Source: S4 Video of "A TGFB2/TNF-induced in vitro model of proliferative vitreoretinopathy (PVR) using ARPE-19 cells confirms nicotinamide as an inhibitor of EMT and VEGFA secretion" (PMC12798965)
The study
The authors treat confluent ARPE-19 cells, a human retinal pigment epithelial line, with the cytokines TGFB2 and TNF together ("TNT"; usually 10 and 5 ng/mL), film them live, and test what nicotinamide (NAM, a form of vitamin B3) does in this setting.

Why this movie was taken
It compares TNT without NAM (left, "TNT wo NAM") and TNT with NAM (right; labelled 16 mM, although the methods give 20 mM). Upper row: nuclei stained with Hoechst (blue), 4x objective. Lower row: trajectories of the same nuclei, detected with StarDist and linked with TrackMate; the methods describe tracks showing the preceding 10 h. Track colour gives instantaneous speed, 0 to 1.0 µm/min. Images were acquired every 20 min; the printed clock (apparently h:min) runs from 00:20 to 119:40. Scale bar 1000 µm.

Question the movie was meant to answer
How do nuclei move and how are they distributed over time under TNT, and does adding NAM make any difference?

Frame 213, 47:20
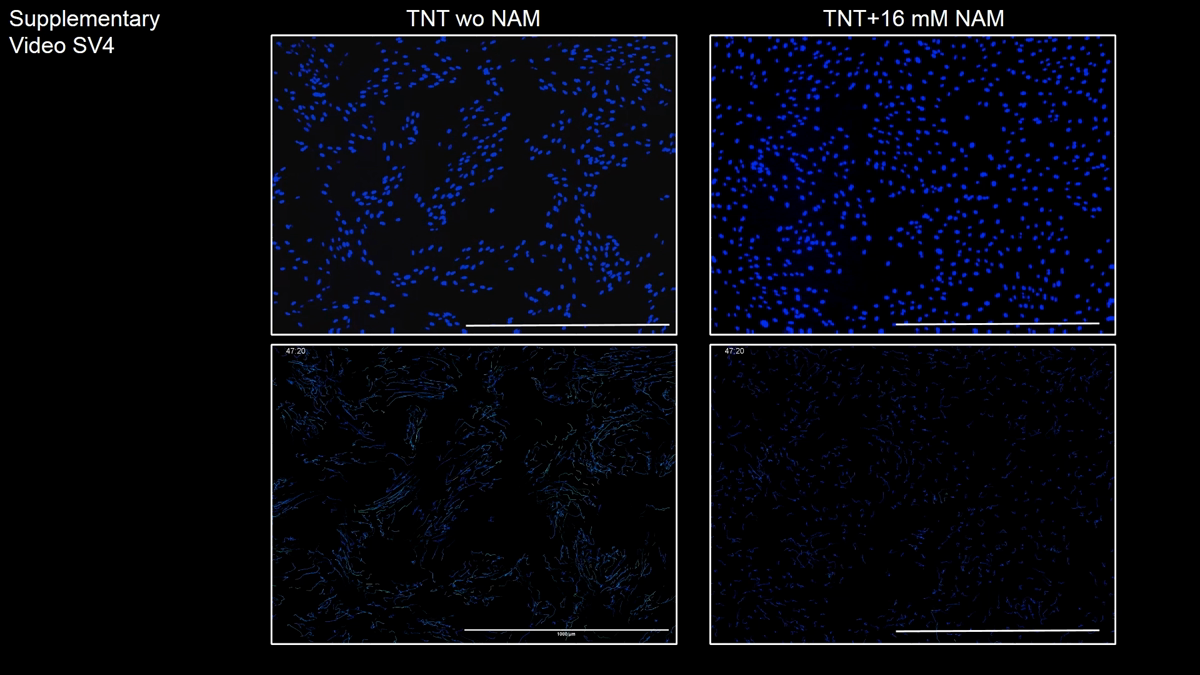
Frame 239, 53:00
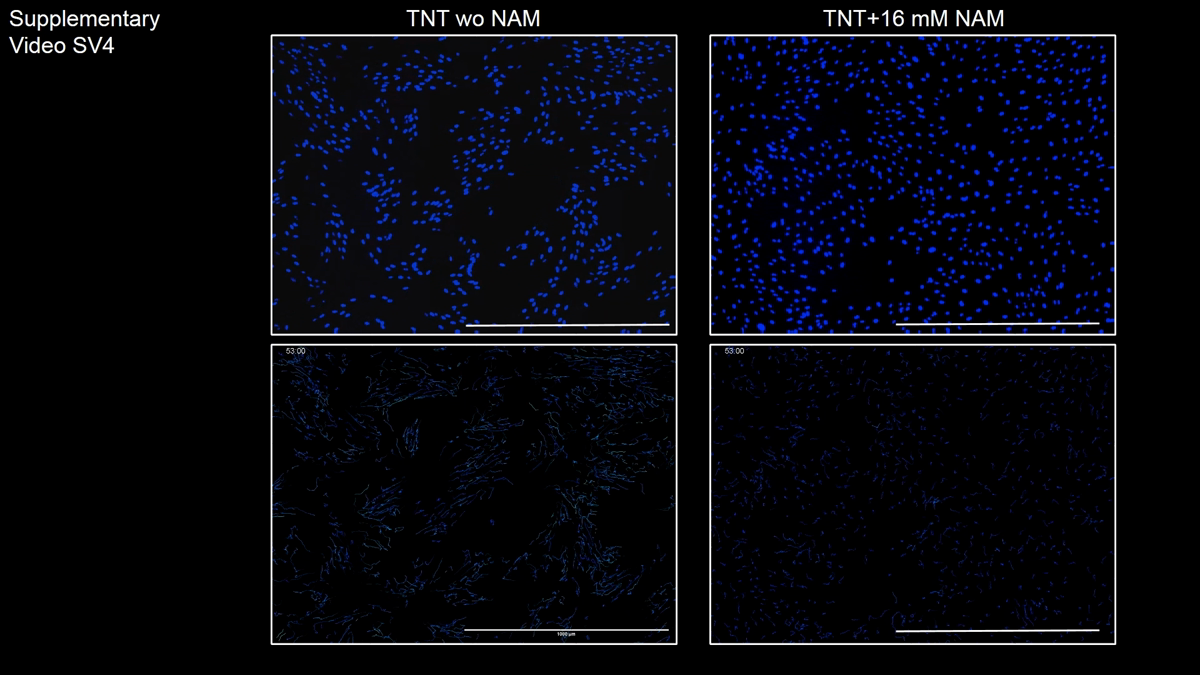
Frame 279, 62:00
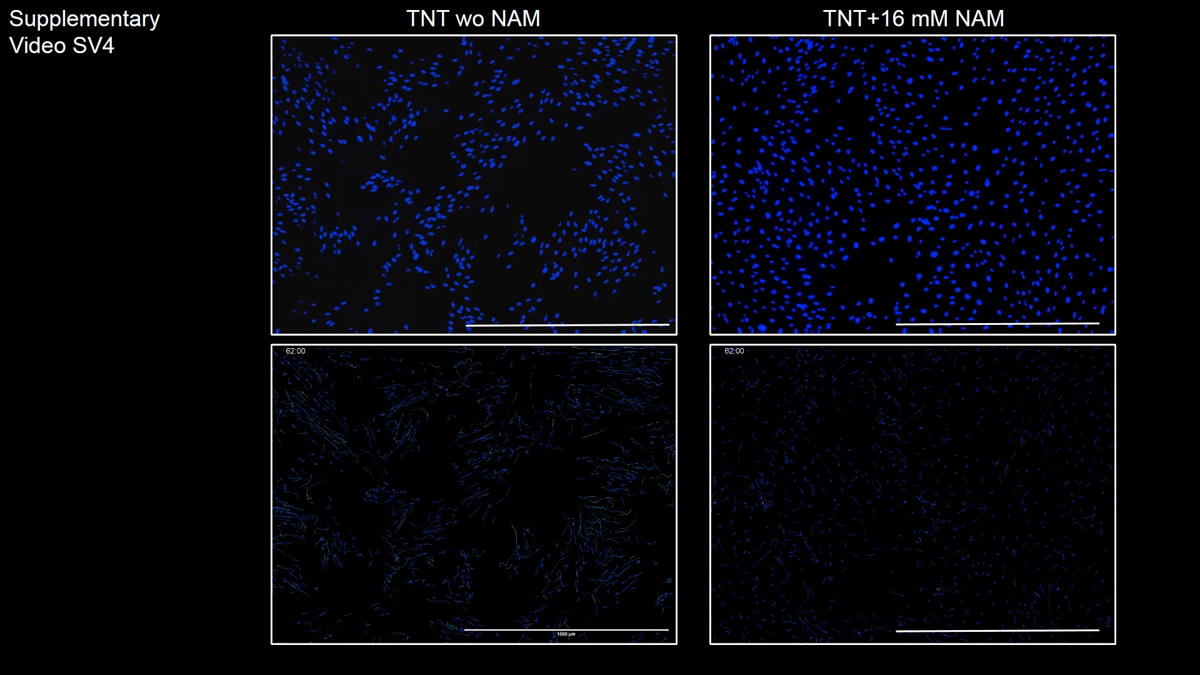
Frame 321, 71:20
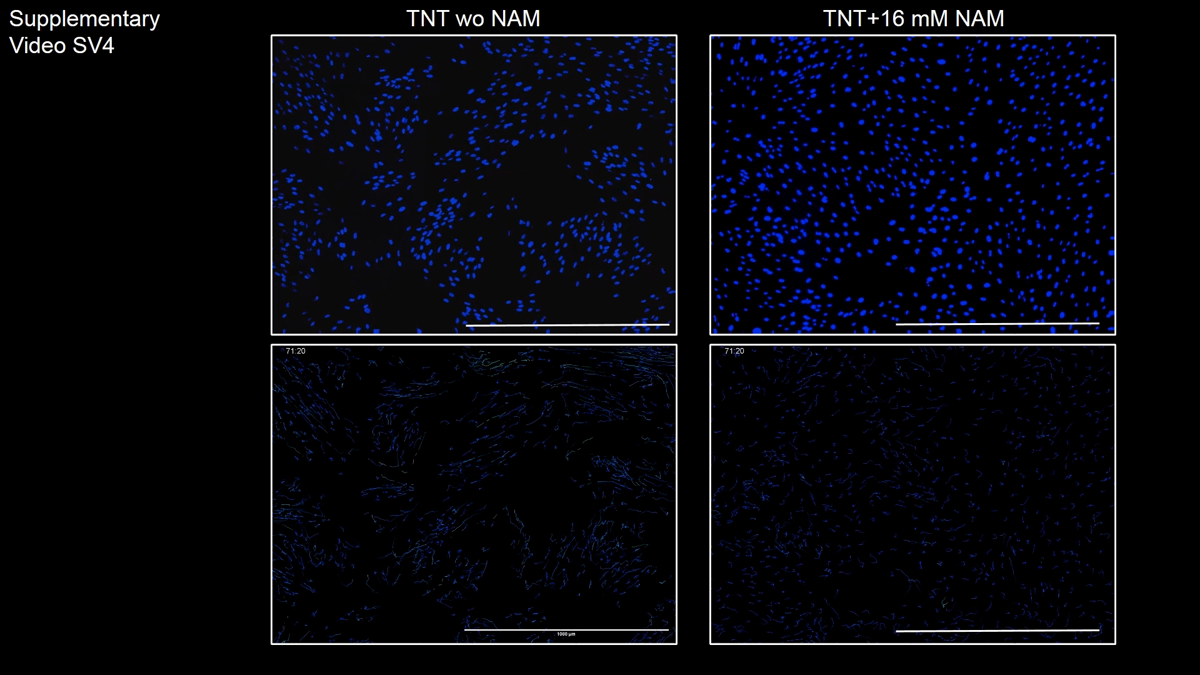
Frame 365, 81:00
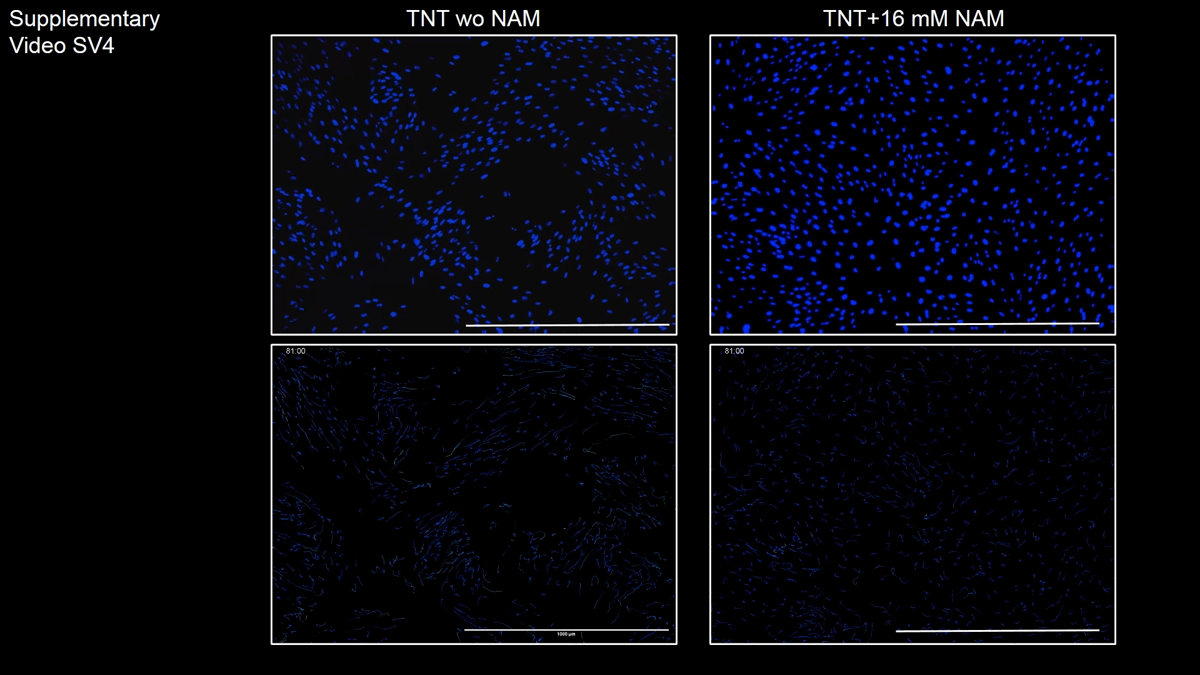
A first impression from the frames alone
A cell-poor space outlives the groups that form its border, then closes as migration slows. The opening stays recognisable from about 47:20 to 92:40 although bands, islands and chains on its border are repeatedly replaced. It grows to about 190 µm radius, then shrinks to 135 µm and almost disappears by 106:00. Slow cells close a space that fast cells left open, so the speed of crawling does not limit filling. This suggests that border tension, contact preference or a substrate property holds it open and later relaxes. Hoechst cannot show whether the space is bare.

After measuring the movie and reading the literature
One nucleus-poor gap lingers, then gradually fills
In one field of retinal cells driven to scar-like behaviour, one area without nuclei stayed open for about two days and filled as cells slowed, but the other gaps in that field did not follow the same rule.

This is one void in one field. Its cause is untested, because no phase, membrane or force images exist for it.

The nucleus-poor space is real. Measured as the largest circle without nuclei, it is recognisable by about 37-41 h, peaks near 195 µm at 60 h, shrinks to 133 µm at 92 h and is no larger than chance by about 100 h. It drifts about 220 µm before settling. Of 29 nuclei on its border at 57 h, 3 are there at 87 h, although lost tracking links inflate that turnover. Mean migration falls from 13 to 5.5 µm/h between 36 and 108 h.

Movement at its border has three stages: mostly outward to about 60 h, no significant net flow from 64 to 76 h, and inward at 2-4 µm/h from 92 to 104 h. For this void, then, net direction and not speed governs filling, as the reader proposed. Simulated independent nuclei would have filled it after 41 h, when it actually grew, and it was still above the simulated limit at 81 h. Opening and holding therefore need coordinated movement. Its eventual closure is no slower than simple dispersal predicts, so nothing need relax. The simulation omits adhesion and crowding, and this void was chosen because it lasted.

The general rule fails in the same field. Following every large void, 3 of 6 shrank in the fast phase, 2 held and 1 left by the edge. In the slow phase 2 of 5 shrank, 1 held, 1 grew and 1 reached the edge. The whole density pattern also lasts longer when cells are slow.

Proposed causes gain little. Border nuclei show no ring-like alignment while the void is open. A substrate defect is unlikely because nuclei occupied the site before and after. Contact preference remains possible and overlaps with clustering. Whether the space is bare is unknown: the paper's phase images show nucleus-poor areas covered by cells, but this culture is over four times sparser than S2.

No other movie repeats it. Dense TNT cells only become more clumped, and S1 shows tearing holes that enlarge.

The paper does not report it; its 'gaps' are aggregates. The nearest paper opened models holes that persist or close with collective activity. What remains is one example in another cell type. Inference: transient clustering in a sparse, activated culture. Phase contrast of this field and replicate wells would settle it.

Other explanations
1. Border tension or contact preference that holds the void and later relaxes (about 15%). For: holding beyond the independent-motion null at 41-81 h; contact preference overlaps with clustering and is not excluded. Against a tangential ring: no tangential nuclear order at 37-76 h (0.05 to -0.14; SD about 0.18 at random centres), and the one rise (0.36 at 83-90 h) comes while the void shrinks. Tension itself untested.
2. Substrate defect (under 5%). For: same neighbourhood at 57-90 h. Against: about 30 nuclei sat there at 36 h and 15 by 108 h; the void drifts.
3. Space covered by cytoplasm, so not bare (about 45%; compatible with the best explanation). For: Fig 2A TNT nucleus-poor areas look covered by aligned cells in phase. Against: S4 is about 190 nuclei/mm2 versus about 880 in S2. Blue background inside (10.0-10.3) is below elsewhere (10.7-11.5), a weak test because of glow and compression. Cannot be settled.
4. Contractile detachment as in S1 (under 5%). Against: S1 holes have a taut rim and enlarge.
5. Detection artefact (under 3%). Detections overlay nuclei and the authors' tracks leave the same black area. Dimming would enlarge a void.
6. Proliferation as main filler (about 5%). Nuclei rise about 5% from 60 to 108 h and inward flow is measured; division inside was not scored.

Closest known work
Nearest opened: PMC13469578 (opened in part), a model of spontaneous holes in monolayers following MDCK work on soft gels. Same: holes arise from collective motion, persist or close, and last longer at higher activity. Different: simulated near-confluent epithelium, and stability attributed to tangential alignment, which I did not find here. Left as new: only the cell type, TNT treatment and one timed example.
PMC13404738 (abstract only): growth-driven closure of imposed millimetre gaps with partial EMT.
PMC11525174 (abstract only): rupture of stretched monolayers.
PMC10136838 (abstract only): TGF-beta plus TNF EMT in stem-cell RPE; no gap dynamics in the part shown.
PMC12798965 (opened) is the source.

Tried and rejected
My first version counted three other large voids as closed by 60 h from fixed positions. Following them showed one of the three was the named void itself, which had moved, and another had drifted to the field edge; the count is corrected. Poisson placement does not explain void size at its peak. Tangential alignment at the border was absent while open. Slowing as a general closing cue fails. Blue background is too weak to show bareness. Void radius in dense S2 was threshold sensitive, so smoothed density CV was used. The independent-motion simulation searched near the 60 h site, so at 40.7 h it starts from 187 µm, not the followed 207. The NAM field has a void that lasted 35 h and closed at nearly constant speed, but that sheet drifts late. A check returned nothing and was rerun.

